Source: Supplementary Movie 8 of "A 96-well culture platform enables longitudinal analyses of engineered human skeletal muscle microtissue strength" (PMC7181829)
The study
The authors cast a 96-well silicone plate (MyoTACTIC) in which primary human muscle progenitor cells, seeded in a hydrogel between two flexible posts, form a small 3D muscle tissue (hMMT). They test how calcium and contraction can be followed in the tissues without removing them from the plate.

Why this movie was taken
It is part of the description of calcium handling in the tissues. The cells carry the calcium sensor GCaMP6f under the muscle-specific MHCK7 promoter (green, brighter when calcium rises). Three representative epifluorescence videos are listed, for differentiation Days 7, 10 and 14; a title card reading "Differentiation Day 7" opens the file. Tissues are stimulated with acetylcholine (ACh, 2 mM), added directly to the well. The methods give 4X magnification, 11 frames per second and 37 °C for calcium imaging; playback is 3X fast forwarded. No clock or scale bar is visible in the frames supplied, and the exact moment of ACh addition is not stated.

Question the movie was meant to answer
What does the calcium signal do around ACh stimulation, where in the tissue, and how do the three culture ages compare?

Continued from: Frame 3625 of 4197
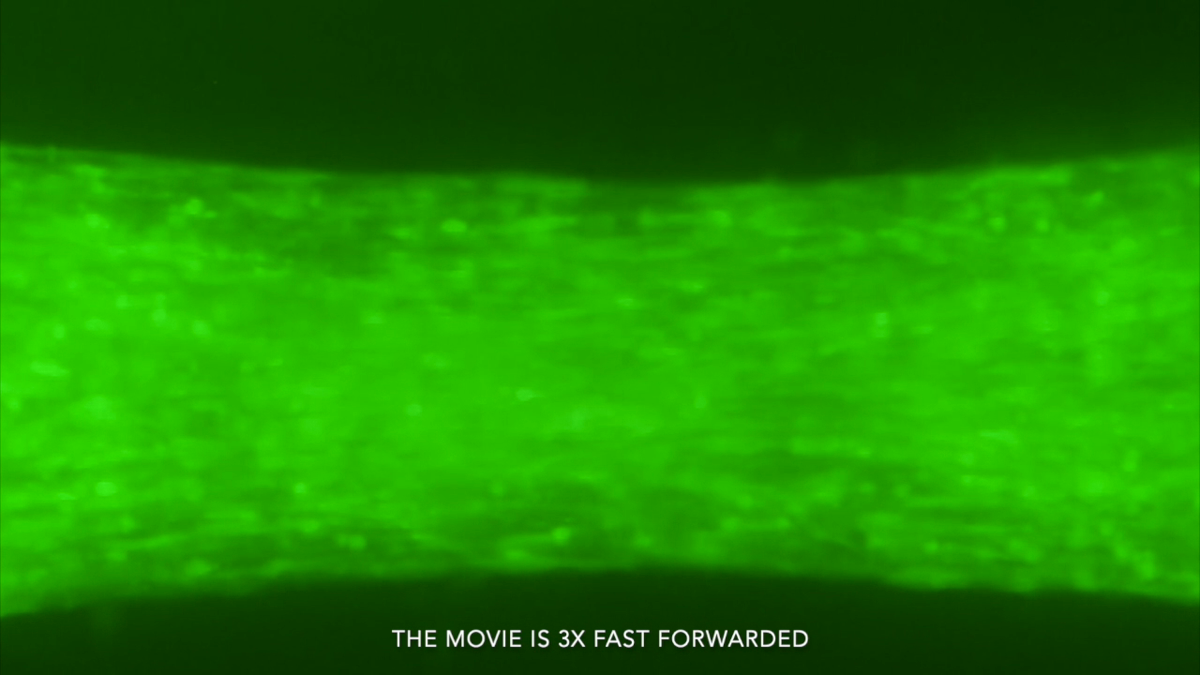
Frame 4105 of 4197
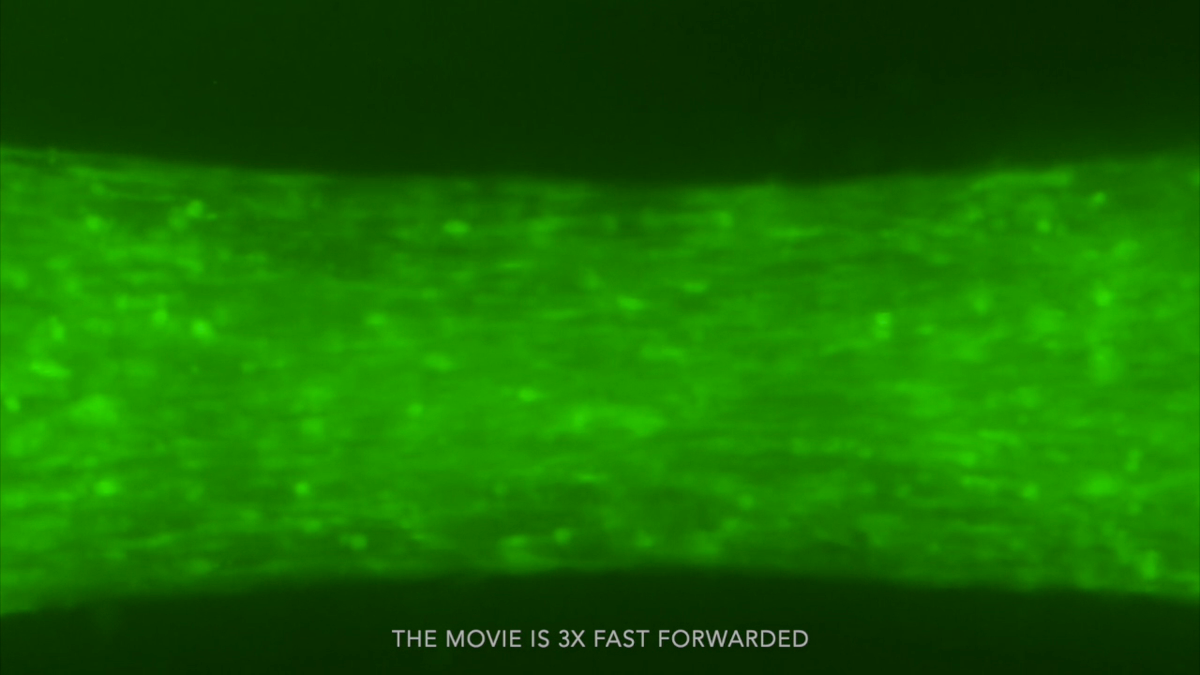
The Day 14 tissue keeps clearing calcium in one smooth decline, faster at first and then tailing off. GCaMP6f falls most in the core toward the late-responding end, so the signal evens out along the tissue and the lag between margins and core narrows. With ACh apparently still present, receptor desensitization probably lets SERCA and surface extrusion outpace release and entry. Store depletion remains possible, and fading out-of-focus glow may exaggerate the core's share.

Rounded cells and short axial segments stand out because their neighbours dim. They hold their places without flaring, so spontaneous transients have not visibly resumed, as in the Day 10 tail. Landmark cells and margins barely shift: the tissue had already relaxed almost fully, leaving under 1% of residual shortening.

About 900 frames after the peak, roughly a third of the displayed rise remains, between Day 7 at a quarter and Day 10 at a half, so visible recovery does not simply speed up with age. Saturation and one tissue per age limit that comparison, and companion twitches clear most of their signal within about 40 frames at every age, so this slow fall probably reports the fading ACh drive more than pump capacity. A return to resting calcium is not established.

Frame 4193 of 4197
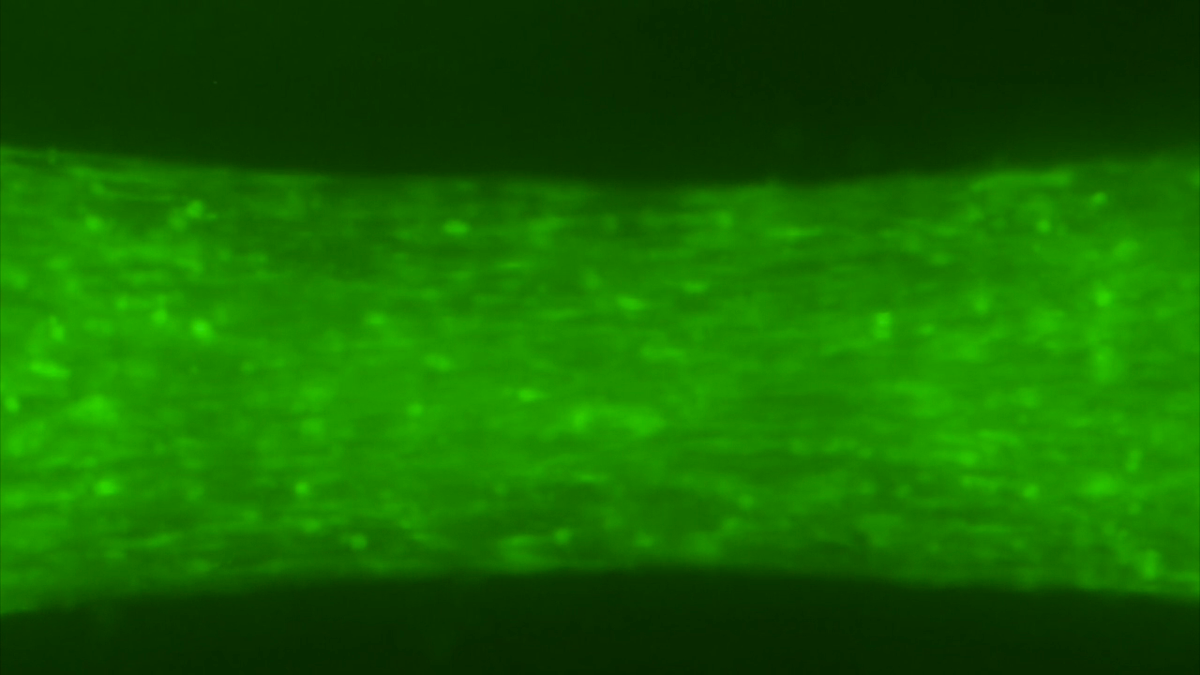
The Day 14 tissue ends its record in the slow tail of recovery: GCaMP6f slips only slightly across the tissue, while the same rounded cells and short axial segments stay bright without flaring. SERCA and surface extrusion probably only just exceed residual entry or leak, though slight bleaching could look the same. Landmark cells and margins hold still, so no late relaxation is detectable, and a return to resting calcium remains unproven.

Across the three ages, the shared result is a near-saturating, tissue-wide rise followed by a long decline, best explained by a persistent ACh drive that fades, probably through receptor desensitization, and a shortening that relaxes well before GCaMP6f falls far. What differs is recruitment, from both margins at Day 7, from one end and one margin at Day 10, and most nearly simultaneous along long myotubes at Day 14; whole-myotube spontaneous flashes, clearest at Day 14; and movement, weak at Day 7 and stronger at Days 10 and 14. These differences fit maturing excitability and contractile machinery, but the broadest spread of recruitment is at Day 10, not Day 7, so ACh delivery probably varies too. Saturation and one tissue per age leave amplitude and clearance rates unranked.

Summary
Human myotubes aligned between two posts turn ACh into a calcium rise and a small contraction. In skeletal muscle generally, nicotinic receptors depolarize the membrane, Cav1.1 triggers RyR1 release, calcium permits contraction and SERCA refills the store. GCaMP6f reports the calcium step. Times are frame numbers, because no clock is shown.

Day 7 myotubes went from a quiet baseline with isolated flares to a broad rise by frame 489. The margins filled before the core (537), the visible length shortened by about 2.4% near 560 and relaxed by about 870, and calcium declined slowly until the clip ended before 1569. The Day 10 tissue flared cell by cell at rest (1681–1801), filled from one end and one margin (from about 1805), shortened by about 3.4% near 1950, had mostly relaxed by 2310, and still held about half its displayed rise near 2873. The Day 14 tissue also flared asynchronously, and a few myotubes flashed along nearly their whole visible length (3018, 3088–3095). Many long myotubes then rose almost together (3113–3145), the tissue shortened by about 3.7% and largely relaxed by 3300, and calcium fell slowly to 4193, where GCaMP6f was still brighter than at 3001. Persistent ACh with desensitizing receptors probably shaped all three declines.

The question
The movie answers partly. At every age, calcium rises across the whole tissue, nears saturation and falls slowly. Both margins precede the core at Day 7 (489–537); one end and one margin lead at Day 10 (1805–1860); at Day 14 (3113–3145) long myotubes rise more nearly together and one margin fills last. Shortening accompanies the rise at all three ages, weakest at Day 7. The addition of ACh is not visible, but the paper's Movie 9 supports the link: a Day 14 tissue given d-tubocurarine still answered electrical pulses yet gave only a small, local rise to ACh. Similar human myobundles show the same block, and similar ACh calcium amplitude over four weeks [PMC4337710]. About 900 frames after the peak, roughly 25%, 48% and 36% of the displayed rise remained at Days 7, 10 and 14, so visible recovery does not speed up steadily with age. Near-saturation, uncertain ACh delivery and one tissue per age prevent ranking of amplitude, speed or clearance.

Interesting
1. Shortening relaxes long before GCaMP6f dims, at all ages. Sensor saturation probably hides an early calcium fall, although fading force at steady calcium is possible. I am confident of the timing, less so of the cause. A low-affinity indicator recorded with post deflection would test it. The calcium decline also takes hundreds of frames, whereas twitches in companion Movie 7 lose most of their signal within about 40 frames at every age, so pump capacity is unlikely to limit it.

2. Spontaneous activity grows from sparse flares at Day 7 to frequent ones at Days 10 and 14, with whole-myotube flashes clearest at Day 14, and no flares are detected in the tails. Maturing excitability could explain the flashes, and residual depolarization or depleted stores the silence. I am confident of the events, less so of the age trend, since sensor brightness rises too. Tetrodotoxin, RyR or IP3-receptor blockers, and ACh washout would test it.

3. Recruitment is most nearly simultaneous at Day 14, but most spread out at Day 10, not Day 7. Excitability alone would predict a steady trend, so mixing of ACh probably contributes and confidence in a maturation effect is low. Staggered recruitment also pulls Day 10 and 14 tissue toward early-responding myotubes, which may waste force on internal stretching. Rapid uniform perfusion with a tracer dye, with and without tetrodotoxin, in many tissues per age would separate these.

